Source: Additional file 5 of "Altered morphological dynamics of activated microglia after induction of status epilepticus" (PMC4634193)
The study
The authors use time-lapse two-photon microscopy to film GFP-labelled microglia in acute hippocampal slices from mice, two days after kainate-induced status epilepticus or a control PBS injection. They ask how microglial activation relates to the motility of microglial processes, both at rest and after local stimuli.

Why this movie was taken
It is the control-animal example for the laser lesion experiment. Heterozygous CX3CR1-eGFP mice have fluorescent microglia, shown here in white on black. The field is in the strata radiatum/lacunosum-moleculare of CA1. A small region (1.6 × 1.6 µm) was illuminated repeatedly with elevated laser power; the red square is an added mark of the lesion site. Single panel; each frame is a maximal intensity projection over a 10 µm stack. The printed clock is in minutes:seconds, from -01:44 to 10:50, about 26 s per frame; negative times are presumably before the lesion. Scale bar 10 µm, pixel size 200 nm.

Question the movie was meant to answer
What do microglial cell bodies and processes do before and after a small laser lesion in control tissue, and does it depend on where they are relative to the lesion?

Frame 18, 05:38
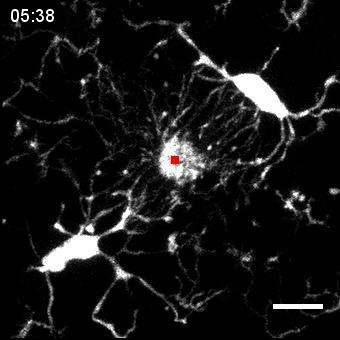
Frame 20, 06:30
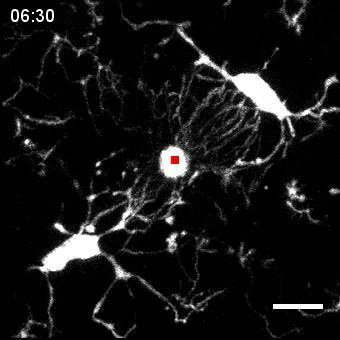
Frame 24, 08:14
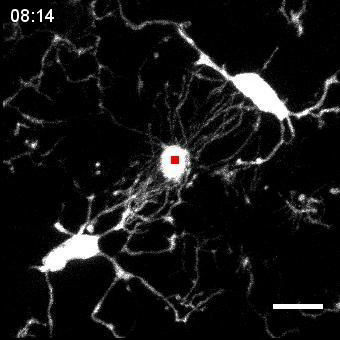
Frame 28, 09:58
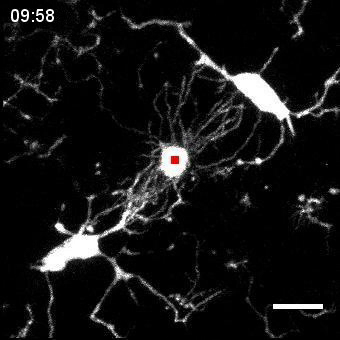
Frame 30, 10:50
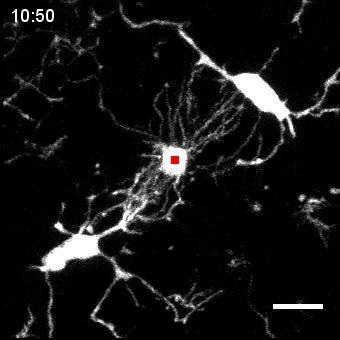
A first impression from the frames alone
A hazy GFP patch seems to travel outward from the plug along the strands. Frames: a diffuse patch lies near the base of the strands at 09:58, is clearer and farther out at 10:24, and farther still at 10:50. By eye it is roughly 5, 9 and 13 µm from the plug centre, or about 3-5 µm per 26 s, faster than most tips advanced on the lesion. It looks softer than the strands beside it. The notes do not mention it. Inference: it may be a lamellar ruffle or swelling moving back along a strand, a tip leaving the plug and carrying material toward its cell, or renewed surveillance. Three unrelated tips passing through the stack could look the same.

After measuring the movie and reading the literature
One soft patch seems to leave a lesion
In the last minute of one movie, a single soft patch of microglial fluorescence appears beside the cluster of processes covering a tiny laser injury and seems to shift about 7 µm away; it is most simply one ordinary process tip pulling back or scanning again, but three frames cannot prove it is one object.

Whether this is one moving object cannot be proved here: it needs z-stacks, faster sampling or later frames, which do not exist. The claim rests on 1 event, 3 frames, in 1 movie, with no repeat in 3 others.

After a pinpoint laser injury, microglia send many fine processes that converge into a bright plug. Here the plug closes near 06:00 and its strands persist. In the last three frames the first reader saw a soft patch moving outward.

The patch is in the pixels. It is a compact, unsaturated excess of about 4-5 µm² at 5.3, 8.4 and 11.9 µm from the lesion in frames 28-30, without image shift or repeated frames. If it is one object, it moves at 7.6 and 8.4 µm/min. The reader's distances hold. Two remarks need narrowing. It does not run along a strand: in frame 29 it lies in a dark gap, and only in frame 30 is it in line with one. It is faster than the incoming front (mostly 0.8-2 µm per frame), but 13-16 of 183 incoming blob steps were as large.

The link across frames is uncertain. Random placement of the same number of blobs gave an outward chain in 0.9% of trials at high thresholds and 20% at a low one; shuffling frames gave 1.8-61%. The threshold was not fixed beforehand, and frame 28 merges with a brightening at the plug edge. Some nearby structures brighten slightly in frames 29-30, so a small focus change is possible.

The simplest reading, about 55%, is a process tip withdrawing or scanning again. It has the area of incoming tips (median 4.1 µm²), though it is dimmer. Which cell it belongs to, its direction of growth, and any cargo are untested. Cargo transport is known in zebrafish, but the off-strand position speaks against it here. Unrelated parts entering the stack remain a serious rival (28%).

The source paper reports retraction and renewed scanning near a pipette, at a median of 1.38 µm/min. Its laser-lesion text, Fig. 4, Fig. S4 and legends treat approach only. Zebrafish filopodia retract at a similar 8.1 µm/min. What is left as new is one case at a laser lesion.

The KA laser movie gives 0 outward chains, but only 4-5 frames follow closure; the pipette movies are too slow. Filming beyond 11 minutes at a few seconds per volume would decide: one continuous stalk reaching the patch supports a tip, separate depths refute a single object.

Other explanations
(1) Unrelated process parts passing through or lighting up in the stack in three consecutive frames: about 28%. For: projection only, three points, chance links in 0.9-20% (random placement) or 1.8-61% (frame shuffles) depending on threshold; frame 28 merges with a general brightening; an alternative link exists at low threshold. Against: similar area, x position (187.6-188.9 px), step and integrated signal. (2) Swelling, phagosome or cytoplasmic cargo carried along a strand: about 10%. For: outward direction, alignment with a strand in frame 30. Against: off every resolved strand in frame 29. No cargo, actin or membrane marker, so untested. (3) Image artefact: about 7%. Drift, saturation and duplicate frames are excluded by measurement; a slight local focus or intensity change is not, since two landmarks and the nearby strands brighten in frames 29-30. It would not by itself explain a shift of position.

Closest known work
Nearest: PMC4634193 (source, opened): same preparation; processes that had moved toward a 2Me-ADP pipette stop, retract or scan again. Different: not at a laser lesion after closure, and slower (median 1.38 µm/min). What is left as new is only this single case at a laser lesion. PMC9674339 (opened by passages): zebrafish microglia; thin filopodia retract at 8.11 ± 0.81 µm/min, larger branches at 3.61 ± 0.82 µm/min, and phagosomes formed at branch tips are carried to the cell body. The filopodial speed is similar to that here, but the patch is about 4 µm² and the species and target differ. PMC4553390 (opened by passages): zebrafish spinal cord, filopodia-like and bulbous-tipped processes extend and retract over minutes. PMC4424843 (opened by passages): mouse cortex laser injury in vivo, bulbous ends moving toward the lesion; no departure in passages read. PMC10929239 (opened by passages): extension and retraction as baseline motility in mouse slices. PMC12782555 (opened by passages): reactive microglia reversing neuronal envelopment in prion disease, different scale. PMC13380708 (opened by passages): slice bead protocol, nothing matching in passages read.

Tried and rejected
Drift or registration jump: zero shift. Saturation: no. Duplicate frames: no. Travel along a visible strand: not supported in frame 29. Second outward chain at the lower cell (130,204 to 125,228): found by the tracker, but the crops show trunk brightening; two more chains near x 173-174 lie on a branch below the plug. Clear trailing stalk in frame 30: only weak signal. Outward chain counts as proof: rejected, because the result depends on threshold. An exceptional speed: rejected, 13-16 of 183 incoming blob steps are as large. Plug disassembly: bright area falls only from 24.5 to 21.6 µm² in frames 27-30, and mean signal within 4.4 µm from 149 to 145.

